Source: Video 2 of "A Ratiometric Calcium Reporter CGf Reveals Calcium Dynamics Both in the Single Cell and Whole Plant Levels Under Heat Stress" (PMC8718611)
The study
The authors built CGf, a calcium reporter made of mCherry fused to GCaMP6f, expressed it in Arabidopsis thaliana (Col-0) from the UBQ10 promoter, and used it to image cytosolic calcium in leaves and pollen tubes.

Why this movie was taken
It belongs to the calibration of the reporter in leaves, in which a leaf is wounded. One leaf is shown in a single merged panel. By the paper's usual colours, green is GCaMP6f (brighter when calcium rises) and magenta is mCherry (calcium-independent reference). The rosette imaging used a fluorescence zoom microscope. The printed clock (min:sec) runs from -02:00 to 20:00; time zero is presumably the wounding. The frame interval, the wounding method and the scale bar length are not stated in the text available.

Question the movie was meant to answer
How does the reporter signal in a leaf behave, in space and time, before and after wounding?

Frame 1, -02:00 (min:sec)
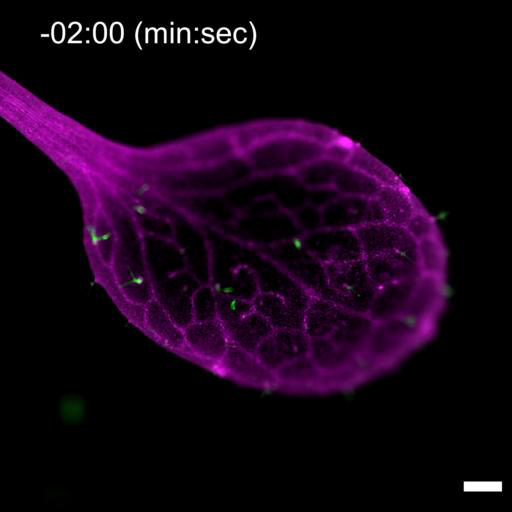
This is an Arabidopsis leaf at rest, its blade joined by the petiole to the rest of the rosette, and every cell driving the UBQ10 promoter should carry the reporter. mCherry marks where reporter protein is, and GCaMP6f reports cytosolic calcium. Plant cells normally hold cytosolic calcium near 100 nM by pumping it into the vacuole and out to the cell wall, so opening channels lets it flood in down a steep gradient. In other leaf work, damage releases glutamate into the wall space and disturbs pressure in the xylem; GLR channels then help carry a calcium rise along the veins. Wounding here will ask where calcium rises, how far it spreads and how long it lasts.

Two minutes before time zero, mCherry dominates the petiole, the midvein, the looped minor veins and their free endings, while GCaMP6f is barely detectable across the blade, as expected for low resting calcium. The veins probably stand out because their cells are small and rich in cytoplasm, whereas mesophyll cells are mostly vacuole and their chlorophyll absorbs light. Strong spots at marginal teeth are probably hydathodes. Only scattered, branched trichomes are bright in the GCaMP6f channel; this could be higher calcium or wall autofluorescence, and one frame cannot separate them.

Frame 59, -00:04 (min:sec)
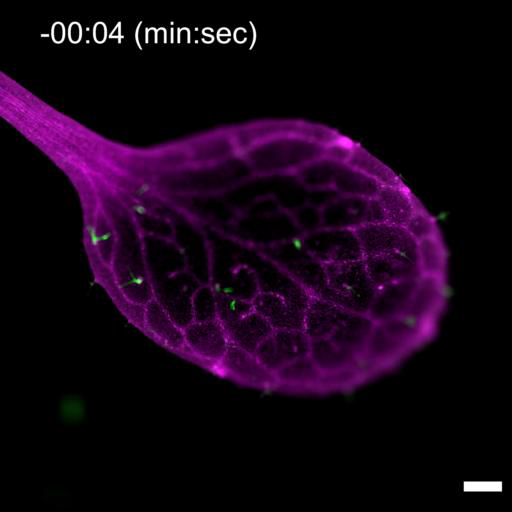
The leaf held cytosolic calcium low and steady through the two minutes before wounding: GCaMP6f stayed barely detectable in veins, blade and petiole, with no wave, spreading patch or lasting local rise that I can see. At this magnification, small or single-cell transients could still be missed. That steadiness probably means pumps and exchangers are matching the small leak of calcium into the cytosol, and that neither the imaging light nor handling is triggering a leaf-wide response.

mCherry also kept its pattern and brightness along the veins and at the presumed hydathodes, so reporter amount, leaf position and focus are stable enough that a later GCaMP6f rise can be read as calcium. The trichomes remained bright without flickering, which fits wall autofluorescence somewhat better than active calcium signalling, although a steadily high calcium level would look the same. Four seconds before time zero, the blade still looks intact.

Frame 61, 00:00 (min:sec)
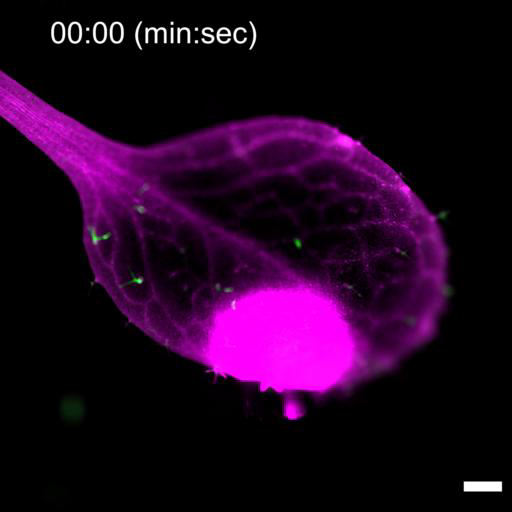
The leaf is apparently being wounded at this instant, across part of one half-blade from the midvein to the margin, but no calcium response has appeared yet. GCaMP6f remains barely detectable in the surrounding veins, mesophyll and petiole, so any calcium entry at the wound has not spread as a visible wave.

The saturated patch cannot be a burst of mCherry: cells cannot make that much protein in four seconds, and signal also appears just beyond the margin. It is probably light from the wounding source, perhaps a laser or hot tip, scattered by tissue; margin trichomes beneath it light up too. The mCherry-to-GCaMP6f comparison is therefore unusable there for now, and a local calcium rise could be hidden. Veins nearby also blur, suggesting glare or a slight displacement of the blade.

If membranes are rupturing, calcium from the wall and vacuole should enter the cytosol of injured cells, while leaked glutamate and pressure changes could alert neighbours within seconds. None of these steps is visible yet.

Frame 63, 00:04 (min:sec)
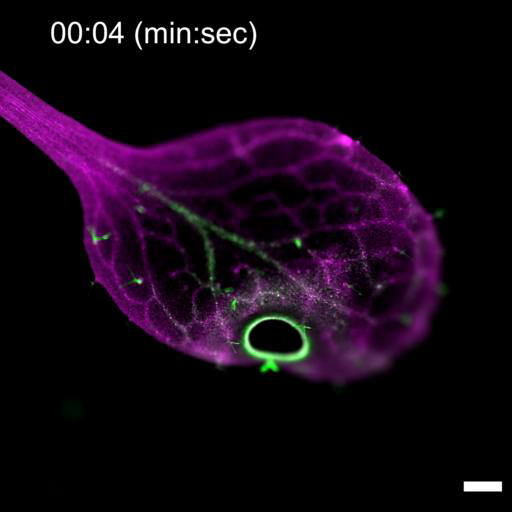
The leaf has begun a vein-guided calcium response within four seconds of wounding. GCaMP6f now rises along the midvein almost to the petiole and in a side vein of the wounded half, while mCherry does not rise with it there. Most veins across the midvein remain at rest, so the signal favours particular vascular routes over spreading as an even ring. Covering more than half the blade this quickly is too fast for diffusion alone. Pressure change or bulk flow in the xylem, carrying glutamate that opens GLR channels, is a plausible cause, but neither is visible here.

The wound itself is a hole near the margin, smaller than the glare suggested in the last note, which fits a brief, intense heat or light source. Its bright rim may be damaged-wall autofluorescence as well as calcium flooding into dying cells. Around it, speckled tissue brightens in both channels, so calcium probably rises there, but altered optics or fluid in air spaces could contribute.

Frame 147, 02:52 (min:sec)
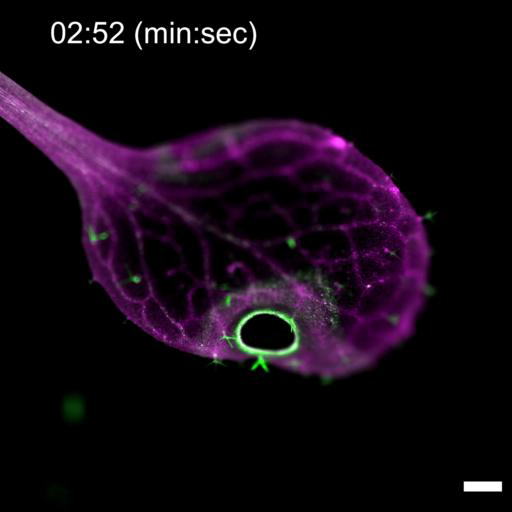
The leaf sent calcium through nearly the whole blade and petiole within half a minute, then cleared most of it. GCaMP6f filled side veins of both halves by 00:08 and reached marginal loops and petiole by about 00:20. Mesophyll between central veins rose from about 00:12 and peaked near 00:20 to 00:32, while the midvein was already fading. So the vein selectivity at 00:04 was an early stage. In other work, a fast vascular wave is likewise followed by a slower one from the veins into surrounding tissue, in unwounded leaves (PMC9586480). Central mesophyll was at half its rise by about 00:45 and near baseline by 01:50, probably through pumps and exchangers; mCherry kept its vein pattern.

Basal tissue responded last. Across the midvein, the basal margin reached half its rise only near 01:15 and stands about at its peak at 02:52, so it is a late response rather than slow recovery. The petiole still holds over a third of its rise. An arc around the wound also stays raised, probably injured but living cells with continued calcium entry. The hole's rim and trichomes stayed bright throughout, favouring autofluorescence. The blade has drawn in by about a third of the scale bar, perhaps from water loss or tilting.

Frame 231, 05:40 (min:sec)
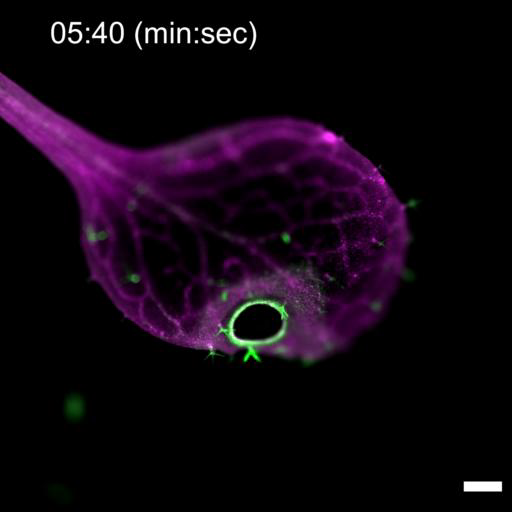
The leaf continued its slow recovery, and no second wave appeared. The petiole lost roughly 70 per cent of its remaining GCaMP6f rise. The basal margin across the midvein, which responded last, held near its peak until after 04:00 and then lost only about a third, while mCherry still marked both. This tail is later and slower than the mesophyll's, perhaps because a weak stimulus spreads into basal tissue slowly or because these cells remove calcium more slowly. A faint signal remains along the midvein.

Tissue around the hole keeps its raised arc and speckles, but about a quarter dimmer. Living cells there may be slowly regaining control of an inward leak, although mCherry is also high in this zone, so altered tissue optics probably contribute.

The blade keeps drawing steadily toward the petiole, and the hole appears narrower. Several trichomes lose focus, favouring bending out of plane over true shrinkage. Turgor loss through the wound could drive this; in other work, wounding and insect feeding also trigger Arabidopsis leaf movements (PMC9197076). The narrower hole therefore does not show wound closure.

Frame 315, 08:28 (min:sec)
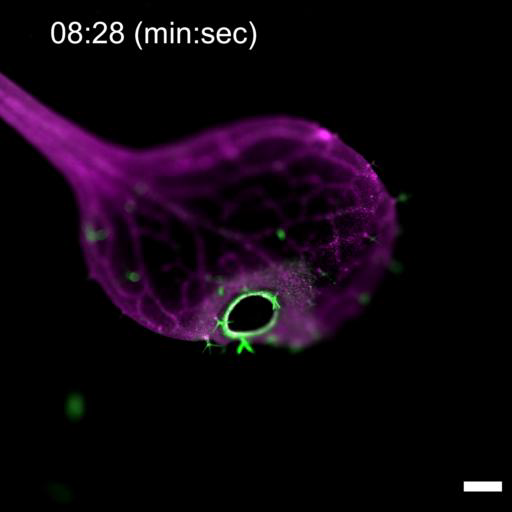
The leaf has now cleared most of the remaining calcium rise from its transport tissues and its base. The midvein's GCaMP6f tail faded gradually, and the late-responding basal margin lost most of its signal only in this interval. The midvein rose within seconds and fell early from its peak, yet kept a weak tail for more than eight minutes, so its cells probably received a small continuing stimulus or cleared the last excess slowly. The petiole levelled off from about 07:20 at a low GCaMP6f signal still roughly twice its value before wounding, with mCherry no higher, so slightly raised calcium may persist there. No new wave left the wound.

Tissue around the hole dimmed only slightly, keeping its speckled GCaMP6f arc without spreading outward. Cells there may be unable to restore low calcium because their membranes leak or their ATP-driven pumps lack energy. Dead tissue with lasting autofluorescence is at least as likely.

The blade drew toward the petiole at an even pace until about 07:00, then almost stopped, while the wounded margin kept creeping toward the midvein more slowly. The halt comes as calcium settles, but water loss reaching a new balance would look the same.

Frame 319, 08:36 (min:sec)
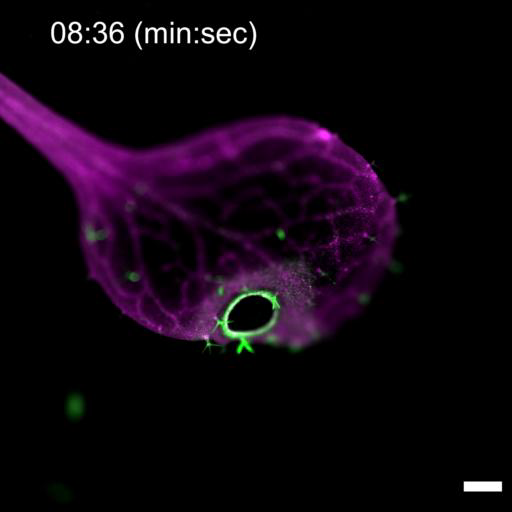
The leaf did not visibly change over these eight seconds. Calcium stays near rest in the midvein, side veins and petiole, where mCherry still dominates, and the GCaMP6f arc around the hole neither spreads nor fades.

The interval is short, but it is long enough to be informative: the first response ran along most of the midvein within four seconds, so a second wave of similar speed and strength should have shown here. The wounded zone therefore seems to have stopped sending a strong signal into the veins, even though its own GCaMP6f signal persists. Either the triggers released at wounding have been diluted or used up, or the vein cells are temporarily unresponsive; nothing here separates these. The arc's steadiness fits a sustained calcium leak or autofluorescence from dead tissue equally well, because both would hold constant over seconds. The blade's slow drawing-in is also too gradual to register over this time.

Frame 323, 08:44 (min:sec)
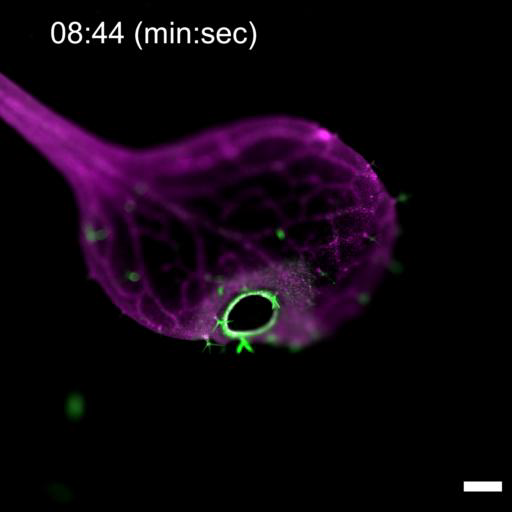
The leaf kept calcium near rest across its blade and petiole over these eight seconds, with no new wave from the wound. GCaMP6f vanishes everywhere at 08:40, even from debris off the leaf, and returns unchanged at 08:44, so this is a dropped channel and not a calcium fall.

With mCherry briefly seen alone, the wound separates into zones. A thin line on the hole's edge is bright in both channels. Just outside it, mCherry drops to roughly half to two thirds of its level in the surrounding tissue, while GCaMP6f relative to mCherry is higher than farther out. Because mCherry and GCaMP6f are one fused protein, cells in this band have probably lost part of their reporter, and much of their signal may be autofluorescence from dead, heated walls. Trichomes are also faint in mCherry, favouring autofluorescence there too. The wider arc still carries clear mCherry, so reporter probably persists there and sustained high calcium in injured cells remains possible.

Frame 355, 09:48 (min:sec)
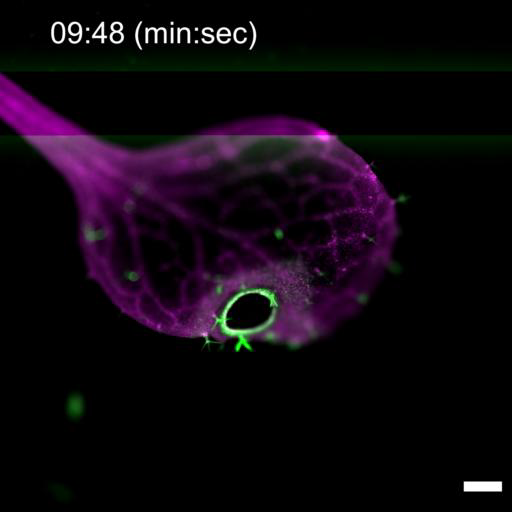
The leaf kept cytosolic calcium near rest for another minute, and no new wave left the wound. GCaMP6f stayed barely detectable in the veins, mesophyll and petiole through 09:36. The apparent rise along the unwounded margin and upper petiole at 09:48 is not calcium: it has straight edges, continues past the leaf into empty background, and leaves mCherry unaffected, so it is a GCaMP6f readout fault. Calcium in that strip cannot be judged at this time point.

Injured tissue keeps its speckled arc without clear fading or spread, so it still does not re-excite the veins, whether through a steady leak in living cells or autofluorescence from dead ones.

The blade's drawing-in continues, very slightly. The hole and its neighbouring trichomes shift a little toward the midvein, while the opposite margin and petiole hardly move. If this holds, local water loss and shrinkage around the wound would explain it better than bending of the petiole, though curling of the wounded half would look similar.

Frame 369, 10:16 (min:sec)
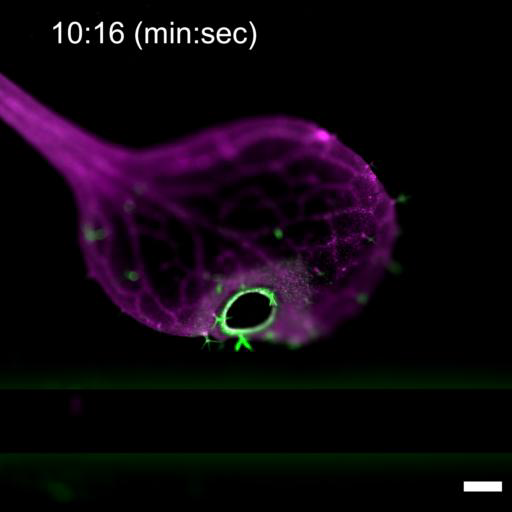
The leaf kept calcium near rest across its blade and petiole for another 28 seconds, with no new wave from the wound. GCaMP6f appears to brighten across the mesophyll at 09:52 and again at 10:12, but each rise follows a straight-edged readout fault and is gone at the next usable view, so it is not calcium.

When mCherry drops out of the central blade at 10:00, GCaMP6f alone barely traces the veins there, which supports the resting reading without the reference masking a weak signal. A trichome in that region stays bright in the GCaMP6f channel, yet is not visible in mCherry alone at 10:12. Since the two proteins are fused, its light is more probably wall autofluorescence than reporter held at high calcium.

The band just outside the hole's edge still has less mCherry than the tissue around it, as expected for partial reporter loss in injured or killed cells, while the surrounding arc retains it. The arc neither fades nor spreads, and the blade's movement is not detectable over this interval.

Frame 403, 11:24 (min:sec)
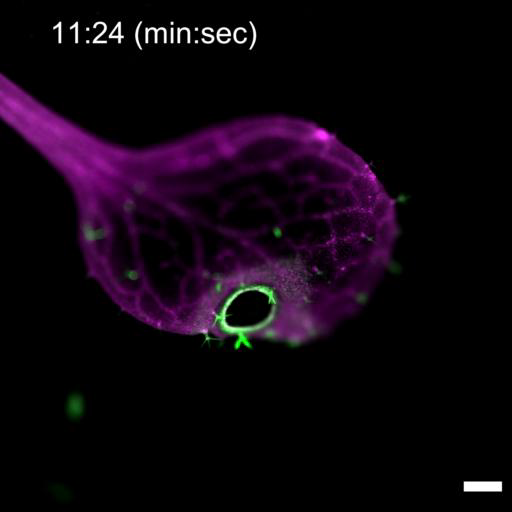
The leaf held cytosolic calcium near rest for another minute, and no new wave left the wound. GCaMP6f reads without faults from 10:28 on and stays barely detectable in the veins, mesophyll and petiole. This confirms that the brightenings around 09:48 to 10:12 were not calcium. Pumps and leak are apparently back in balance across the uninjured tissue.

The injured arc keeps both its brightness and its outer edge relative to nearby veins. More than eleven minutes after wounding, the damaged state is therefore not visibly spreading from cell to cell, as it might if dying cells kept triggering their neighbours. A steady leak in survivors and autofluorescence from dead tissue both still fit.

The hole and nearby trichomes move very slightly toward the midvein again, while the opposite margin and petiole stay put. This supports a change local to the wounded half, either water loss or curling, over bending of the petiole.

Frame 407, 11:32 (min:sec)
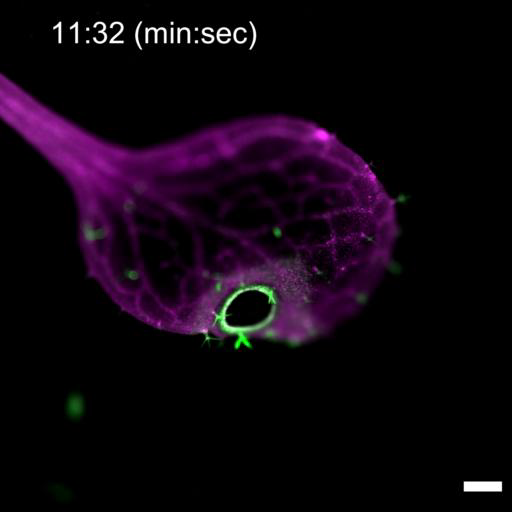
The leaf did not visibly change its calcium over these eight seconds, and no new wave left the wound. At 11:28 mCherry drops out everywhere and returns at 11:32, a lost channel rather than lost reporter, so GCaMP6f can be read without the reference masking it.

GCaMP6f is weak but present in the petiole and the brightest presumed hydathode, very faint along the midvein, and almost absent from mesophyll. These sites are also rich in mCherry, so resting reporter explains part of this glow. In the petiole, however, GCaMP6f stays roughly twice as bright as before wounding while mCherry is no higher, so a small lasting calcium rise there is plausible; slight focus changes and the low signal level leave this uncertain.

Around the hole, GCaMP6f forms a wider zone than the "arc" of earlier notes, reaching the margin on the side toward the leaf tip, where mCherry had partly masked it. Its fairly abrupt outer edge suggests a boundary of damaged or fluid-filled tissue more than a freely diffusing trigger, which should fade gradually. A calcium leak in surviving cells remains possible.

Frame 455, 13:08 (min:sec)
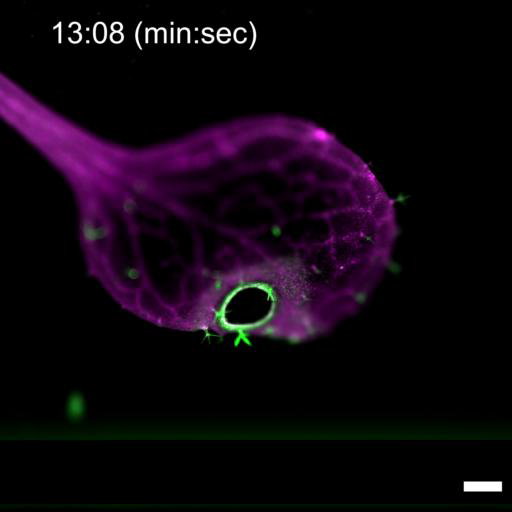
The leaf kept cytosolic calcium near rest for another minute and a half: GCaMP6f stayed barely detectable in the veins, mesophyll and petiole, and no new wave left the wound. The band that appears at 13:08 lies in empty background and does not touch the leaf, so the resting reading stands. Injured tissue keeps its GCaMP6f zone at the same brightness and extent, again fitting either a sustained calcium leak or autofluorescence from dead cells.

The slow movement of the wounded half continues. The hole and its trichomes shift slightly toward the midvein while the hole keeps its size and the opposite margin and petiole stay put. Toward the leaf tip, mCherry-rich points along the veins lose some sharpness, while a margin trichome looks sharper. Such opposite focus changes suggest the blade is also tilting or curling, probably as damaged tissue loses turgor unevenly; in-plane shrinkage alone would not readily produce them.

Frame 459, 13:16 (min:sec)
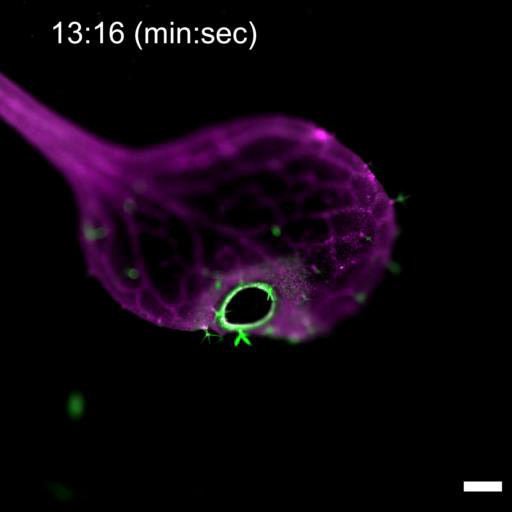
The leaf did not visibly change its calcium over these eight seconds, and no new wave left the wound. The mCherry flare across the blade at 13:12 is a readout fault: it borders a straight-edged blank strip and is gone four seconds later, far too fast for cells to make and then remove reporter.

In that strip the cells can be read by GCaMP6f alone. The midvein and mesophyll there are almost dark, with only trichomes, the basal margin and very faint veins toward the leaf tip showing. Vein cells that rose within four seconds of wounding have therefore probably returned to low cytosolic calcium, and mCherry is not hiding a strong remaining signal.

The injured zone keeps its GCaMP6f brightness and outer edge, so this interval still cannot separate a steady calcium leak from autofluorescence of dead tissue. The wounded half's slow movement is not detectable over so short a time.

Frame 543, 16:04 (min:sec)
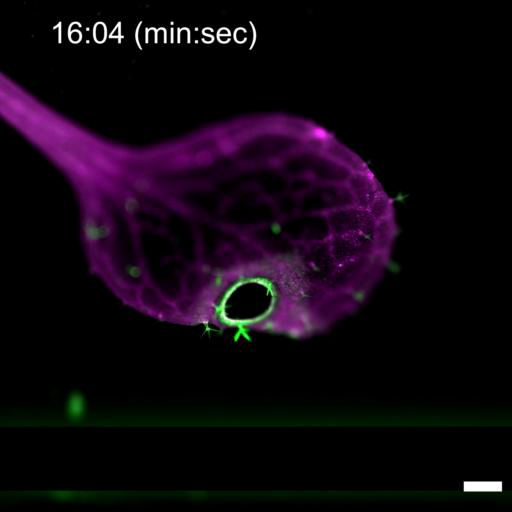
The leaf kept cytosolic calcium near rest for almost three more minutes: GCaMP6f stayed barely detectable in the veins, mesophyll and petiole, and no new wave left the wound. The straight-edged bands at 16:04 lie in empty background and do not affect this reading. Around the hole, the injured zone keeps its outer edge and dims by only about a tenth in its inner arc, so any damaged state is still not visibly recruiting neighbours. A slowly easing calcium leak and autofluorescence both remain possible.

The blade is still moving slowly. The wounded margin and hole move most, while the leaf tip and the presumed hydathode on the opposite margin move several times less in the same direction, and the petiole stays put. The hole keeps its size, and veins near the blade base lose sharpness, which favours a gradual tilt or curl of the whole blade over shrinkage around the wound. Uneven turgor loss probably drives this, though a growth or bending response is possible.

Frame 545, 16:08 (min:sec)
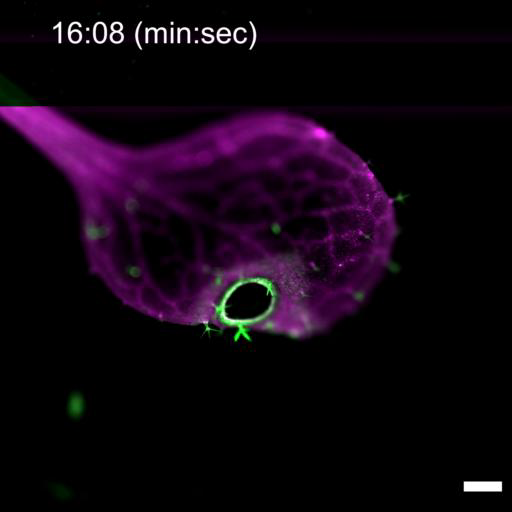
The leaf did not visibly change its calcium over these four seconds, and no new wave left the wound. The far end of the petiole has not lost reporter: mCherry is blank there in a straight-edged strip that also crosses empty background, so this is a readout fault, as is the slight mCherry brightening just below it.

The fault lets the petiole cells be read by GCaMP6f alone. Their signal is weak and fairly even across the petiole, with no brighter vascular strand. A wound signal still travelling in the veins would be expected to make such a strand, so none is probably passing now. The even glow is still roughly twice the petiole's level before wounding, which fits a small, uniform calcium rise on top of resting reporter fluorescence, with wall autofluorescence perhaps adding to it.

The injured zone keeps its brightness and outer edge, and the blade's slow tilt is not detectable over so short a time.

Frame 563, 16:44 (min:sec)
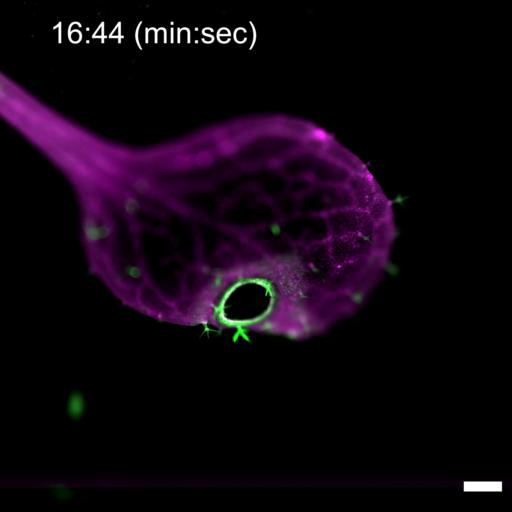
The leaf begins to change at the end of these 36 seconds. At the far visible end of the petiole GCaMP6f starts to rise at 16:40 and is about half as bright again by 16:44, while mCherry there stays steady, so calcium is probably rising in petiole cells on the rosette side. The rest of the petiole and the blade stay near rest, and no new wave left the wound. The broader brightening of petiole and upper margin at 16:24 is a readout fault, because it continues into empty background and is gone by the next usable view.

With mCherry lost at 16:32, GCaMP6f is strong only in trichomes and the injured zone, which still stops fairly abruptly on both sides of the hole. With GCaMP6f lost at 16:20, mCherry alone hardly shows the trichomes, favouring autofluorescence, and the band of reduced mCherry around the hole persists. The surrounding arc retains mCherry, so a calcium leak there remains possible.

The blade also reverses: between about 16:24 and 16:44 its tip moves back toward the wounded side, faster than it had been creeping away. The two changes nearly coincide, but nothing here shows that one causes the other.

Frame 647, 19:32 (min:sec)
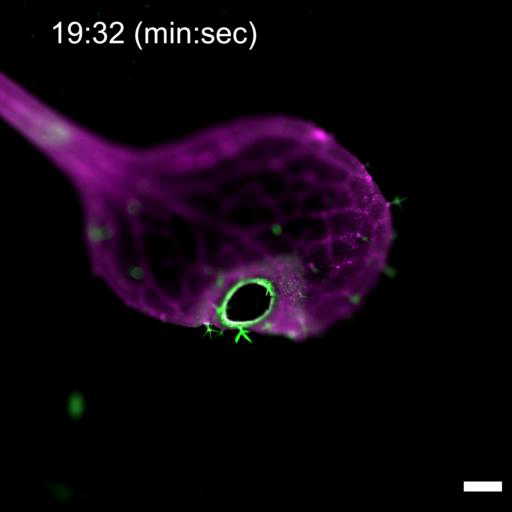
The leaf now shows a second, much slower calcium event, travelling along the petiole from the rosette side toward the wounded blade. The GCaMP6f rise that appeared at the far end at 16:40 is clearer by 17:12 and advances steadily as a soft front, still about one scale bar short of the blade base at 19:32. It stays within the petiole and has no straight edges, so it is unlikely to be a readout fault, and mCherry does not rise with it.

The first wave ran down this same stretch in the opposite direction in about eleven seconds; this one is some fifteen to twenty times slower. Tissue behind the front stays raised across the petiole's width and then fades over one to two minutes, so cells apparently raise calcium in turn and then pump it out. In other work, local waves driven by diffusion are likewise 10 to 100 times slower than vascular waves (PMC9586480). Cell-to-cell relay or a slowly moving stimulus could drive this one; it may be a delayed wound response or spontaneous.

Vein and mesophyll calcium in the blade stays near rest. As the front passes, the blade first shifts further toward the wounded side and the petiole, then from about 19:00 starts back toward the tip side; a link to the petiole calcium is only a guess.

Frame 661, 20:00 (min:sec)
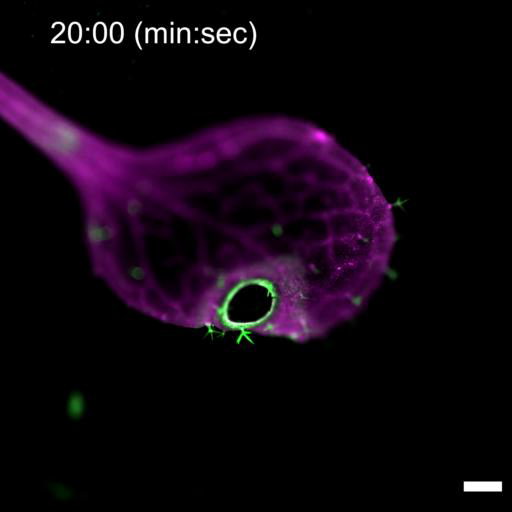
The petiole's slow GCaMP6f signal keeps advancing toward the blade at an unchanged pace and strength, while the blade itself stays near resting calcium. In 28 seconds the front covers a little over a third of the scale bar's length, still short of the blade base, while mCherry shows the petiole itself staying in place. The front is sharp and now bright across most of the petiole's width, and tissue it has passed stays raised and then fades. That is expected if cells raise calcium in turn and pump it out, probably through cell-to-cell relay or a slowly spreading stimulus; an autofluorescent particle drifting along the petiole should leave no such fading wake. The movie ends before the blade can show whether it responds.

The injured zone remains confined after twenty minutes, with its outer edge in place, leaving a sustained leak and autofluorescence unresolved. The blade tip and wounded margin shift away from the petiole, opposite to the early drawing-in, so the blade may be tilting back or slowly regaining turgor; permanent shrinkage fits less well.

